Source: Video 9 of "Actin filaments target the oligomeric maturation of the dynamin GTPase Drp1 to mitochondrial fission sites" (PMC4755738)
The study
The authors use live-cell microscopy of cultured human U2OS osteosarcoma cells, together with assays on purified proteins, to study how the dynamin-family GTPase Drp1 comes to assemble on mitochondria and how this relates to mitochondrial fission.

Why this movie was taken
It is part of the basic description of Drp1 puncta at higher resolution than ordinary confocal microscopy; no drug treatment is mentioned for it. The cells (gDrp1-U2OS) stably express GFP-Drp1 (green), with endogenous Drp1 partly suppressed by shRNA. They also transiently express Tom20-mCherry (red), which labels the outer mitochondrial membrane. Bright green spots are called Drp1 puncta and are taken to be Drp1 oligomers. Imaging is live 3D structured illumination microscopy (3D-SIM). There is one panel, a small region of a cell, with 7 frames 4.5 s apart, covering 27 s; the clock is min:sec. Scale bar 1 µm. Whether a single plane or a projection is shown is not stated.

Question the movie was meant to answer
How do individual Drp1 puncta behave over time, in position and shape, relative to the mitochondria?

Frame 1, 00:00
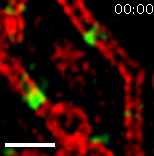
Mitochondria in this U2OS cell form tubules bounded by an outer membrane, which Tom20-mCherry marks. SIM resolves that membrane as two parallel walls around an unlabelled interior. Drp1, a dynamin-family GTPase, exchanges between cytosol and membranes. From other work, receptors such as Mff help recruit it to the outer membrane, where it assembles into oligomers that can encircle a tubule and constrict it using GTP hydrolysis. Many mitochondrial puncta nevertheless never lead to division, and the GFP tag may itself make puncta slower to disassemble [PMC7479153], so the movie asks whether individual assemblies stay put, move, or change shape on their tubule.

At the start, Drp1 is already assembled at several sites of very different size. The largest assembly, about 0.4 µm across, spans most of the tubule's width, just before that mitochondrion meets a ring-like or looped stretch. On the far side of this loop, a smaller Drp1 streak lies where the loop touches or joins another strand of outer membrane, a possible junction. Another sits mainly on one wall of the long curved tubule, with a fainter arm reaching toward the opposite wall, perhaps a partial or tilted collar. Farther along this tubule, two weak spots face each other on opposite walls, possibly a small ring cut in section or two separate oligomers. Membrane continues on both sides of the large puncta, so there is no clear division yet, although dense Drp1 signal could hide a narrowing beneath it.

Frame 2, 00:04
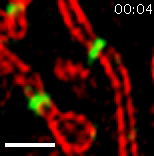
The Drp1 assembly on the long tubule has reorganised within about 4 s. Its signal was concentrated on one wall, and it now forms a bar nearly 0.5 µm long across the tubule, with a faint tail beyond one wall. This strengthens the collar reading: Drp1 may have redistributed or added subunits around the membrane, although rotation of a tilted collar or a focus shift could look similar. The outer-membrane walls draw closer together just before the bar, hinting at constriction. Membrane resumes beyond it, so division is not shown.

The bar sits about 0.3 µm farther along. Of the weak facing pair ahead of it, only one spot is clear, about 0.4-0.5 µm farther along too, so the tubule itself probably carried both.

The largest assembly stays beside the loop, now cupping a small Tom20-marked ring. The loop has become a bulb with a continuous, rounded outer membrane. The strand that met it is gone, and only a weak Drp1 spot remains on the bulb's outer wall. The strand may have been cut at this Drp1 site, but it could equally have only touched the loop and then moved away or out of focus.

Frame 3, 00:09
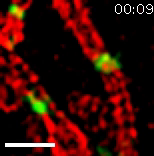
The Drp1 assembly on the long tubule stays attached but changes shape again. The compact bar has become a broader, less intense patch about 0.5 µm across, with Drp1 partly surrounding Tom20-marked membrane. Its summed signal has not fallen, which favours the same Drp1 spreading out, or a collar viewed more obliquely, over net disassembly. Membrane within and beyond the patch argues against completed division, and there is no clear further narrowing.

The patch advanced roughly 0.3 µm in the same direction as before. The adjoining tubule shifted too, but less clearly, so carriage by the mitochondrion may be combined with some sliding along it. The membrane beyond has become speckled, probably from motion or focus change during SIM acquisition rather than fragmentation.

The largest assembly barely moved while its Drp1 became an elongated core with a tail along one wall and its summed signal kept falling, by at least a quarter since 00:00, so it may be losing subunits. The neighbouring bulb has stretched into a broad stretch whose end now lies at or beyond the frame edge. A faint Drp1 streak lies past it, off visible membrane.

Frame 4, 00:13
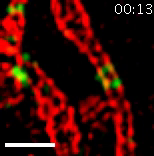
The largest Drp1 assembly, nearly stationary until now, appears to have relocated. Its bright core is now a rod about 0.4 µm long, roughly 0.7 µm back, alongside the same mitochondrion or a neighbour abutting it. The mitochondrion beyond it shifted much less, so carriage by its membrane alone is a poor explanation. Drp1 may have slid along the outer membrane, but 4.5 s between frames also allows loss at one site and assembly at another. Outer membrane is present where the core had been, so its departure left no evident cut.

The long-tubule assembly advanced about another 0.3 µm and opened into unequal Drp1 spots on both walls around a small unlabelled interior, the brightest on one wall. This fits a tilted or incomplete collar, though separate oligomers or partial disassembly remain possible. A weak spot ahead on the outer wall is only about 1.3 µm away, against about 1.9 µm at 00:04. If it is the same spot, Drp1 has gained on a mark on its own tubule, which points to sliding. The tubule is narrow here, but similarly narrow just to either side, so local constriction is unproven; farther back it has swollen to about 0.5 µm. Its walls beyond are again continuous, supporting the earlier view that the speckling was not fragmentation.

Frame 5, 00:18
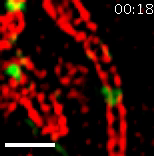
The Drp1 assembly on the long tubule stays with its mitochondrion through a fourth reshaping. The separate wall spots are now a cup-shaped band about 0.4 µm wide, with signal on both walls and joined between them. This favours one collar changing tilt or subunit arrangement over independent oligomers, though focus could contribute. It sits about 0.3 µm farther along, while the tubule beyond moved mostly sideways, so sliding may add to carriage. The walls are not clearly narrower here and continue beyond, so there is no sign of division. About 0.9 µm behind, a new faint pair of Drp1 spots faces across the tubule, close to a neck about 0.2 µm wide where the swollen part ends. It may be Drp1 left behind by the assembly or a fresh, small one.

Near the frame edge, a facing pair of Drp1 spots has likewise become a single band across its mitochondrion. The large rod has compacted to about 0.3 µm and shifted only slightly, so its travel looks intermittent.

The neighbouring mitochondrion's end has drawn back into view by about 0.3 µm and looks blunt. This mitochondrion already had a closed, rounded end at 00:04, so retraction or movement of an existing tip explains it more simply than a new division. Faint Drp1 streaks lie beside and beyond it, off visible membrane.

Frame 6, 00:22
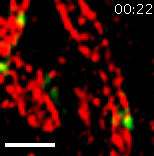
The Drp1 assembly on the long tubule makes its largest step yet, about 0.5 µm in 4.5 s, and becomes lopsided again. Most of its Drp1 now sits on the outer wall, with weaker signal on the opposite wall and a thin link between them. This still fits one tilted or uneven collar, though focus or subunit exchange could shift the balance. The tubule moved sideways only about 0.1 µm, so sliding along it is now better supported, unless the tubule also moved lengthwise. Its walls are no closer together here and continue beyond, so Drp1 has travelled without visible division. The faint Drp1 pair behind it has vanished, so that was short-lived or left focus. One wall is also interrupted there, but this stretch is dim and speckled, so a break cannot be claimed.

Near the frame edge, the assembly on the other mitochondrion has moved inward by about 0.3 µm and changed from a band to a spot on one wall, with membrane on both sides. The large rod has moved out to the frame edge, so its shape can no longer be judged.

The neighbouring mitochondrion keeps its blunt end as it shifts the same way as the rod, so the rod may now be carried along with it. Its earlier faint Drp1 streaks are gone, while others lie beside its opposite wall, perhaps on unlabelled or out-of-focus membrane.

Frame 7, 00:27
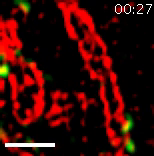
The Drp1 assembly on the long tubule no longer looks like one collar: two spots about 0.4 µm apart now lie along the same outer wall, and the signal on the opposite wall has gone. Their summed signal is close to that of the single assembly before, which favours a split over a second oligomer being added, though one moving into focus is not excluded. An oblique helix is possible but less simple, so the single-collar reading is weakened. The nearer spot barely advanced while the tubule shifted about 0.1 µm sideways, so Drp1's progress is uneven. Beside the farther spot the walls converge from about 0.35 µm apart to under 0.2 µm, a candidate constriction, but membrane continues to the frame edge, so division is not shown. The dim stretch behind has continuous walls again, so its earlier interruption was no lasting break.

The neighbouring mitochondrion now shows a continuous rounded outer membrane at its end, as it did at 00:04, with only a trace of Drp1 there.

The assembly near the other frame edge moved back about 0.3 µm with a small cap of outer membrane. Only thin, faint membrane arms reach from this cap toward the mitochondrion below, where both walls were strong before. Fission is possible, but so is movement out of focus, and no later frame can decide.

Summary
Drp1 assembles from a cytosolic pool into oligomers on the outer mitochondrial membrane. In other work these can encircle a tubule and constrict it using GTP hydrolysis. Here Drp1 was already assembled at 00:00. On the long tubule, one assembly was rebuilt or reoriented at nearly every step: a one-sided spot (00:00), a bar (00:04), a patch (00:09), spots on both walls (00:13), a cup (00:18), a lopsided pair (00:22), then two spots on one wall (00:27). It ended up about 1.8 µm from its start by 00:22, and membrane continued beyond it throughout. The largest assembly stayed beside its loop until 00:09 while losing signal, then apparently relocated at 00:13, and later lay at the frame edge. The loop met another strand beside a smaller Drp1 spot at 00:00; by 00:04 the strand was gone and the loop had a closed, rounded end. That end lay at or beyond the frame edge at 00:09-00:13 and drew back into view from 00:18. A near-gap beside the assembly near the other frame edge at 00:27 could be fission or loss of focus. No division at a Drp1 assembly was clearly captured.

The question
The movie answers partly. Drp1 assemblies remain associated with mitochondria for many seconds while changing position and shape. The long-tubule assembly shows this best, moving in one overall direction from 00:00 to 00:22 and alternating between one-walled and two-walled forms, as a tilted or uneven collar might. The largest shows a pause, then a jump (00:09 to 00:13). The pair at 00:27 has about the same total Drp1 signal as the single assembly before it, so splitting is favoured, but a second oligomer is not excluded. Because frames are 4.5 s apart and the imaging depth is unstated, the movie cannot cleanly separate sliding from carriage, subunit exchange or focus change. It also does not show whether reshaping leads to fission.

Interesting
1. The long-tubule Drp1 assembly advanced at a mean of about 0.08 µm/s. A weak spot farther along moved with it at first (00:00 to 00:04), as carriage would give, but by 00:13 the assembly had closed on it from about 1.9 to 1.3 µm, as sliding would give if the spot is the same one. Confidence in net travel is high, in sliding moderate. Photoactivated patches of matrix or outer membrane would mark the tubule itself; nocodazole or latrunculin would test cytoskeletal dependence.

2. The looped mitochondrion lost its contact with another strand beside a Drp1 spot between 00:00 and 00:04, leaving a rounded end with weak Drp1. It could be a division or an overlap that moved apart. In another SIM movie of this study (Video 7), a clear division left two rounded ends with Drp1 kept on one. The later rounded tip, with little Drp1, is probably this same end moving back into view. Confidence in the closed end is high, in division low. Faster volumetric imaging with a matrix marker would decide.

3. Faint Drp1 lay off visible Tom20-marked membrane (clearest at 00:18 and 00:22). It might sit on another organelle, such as ER or peroxisomes, where other work has reported Drp1, or on out-of-focus mitochondria. Confidence is low. Volumetric imaging with ER and peroxisome markers would test this.

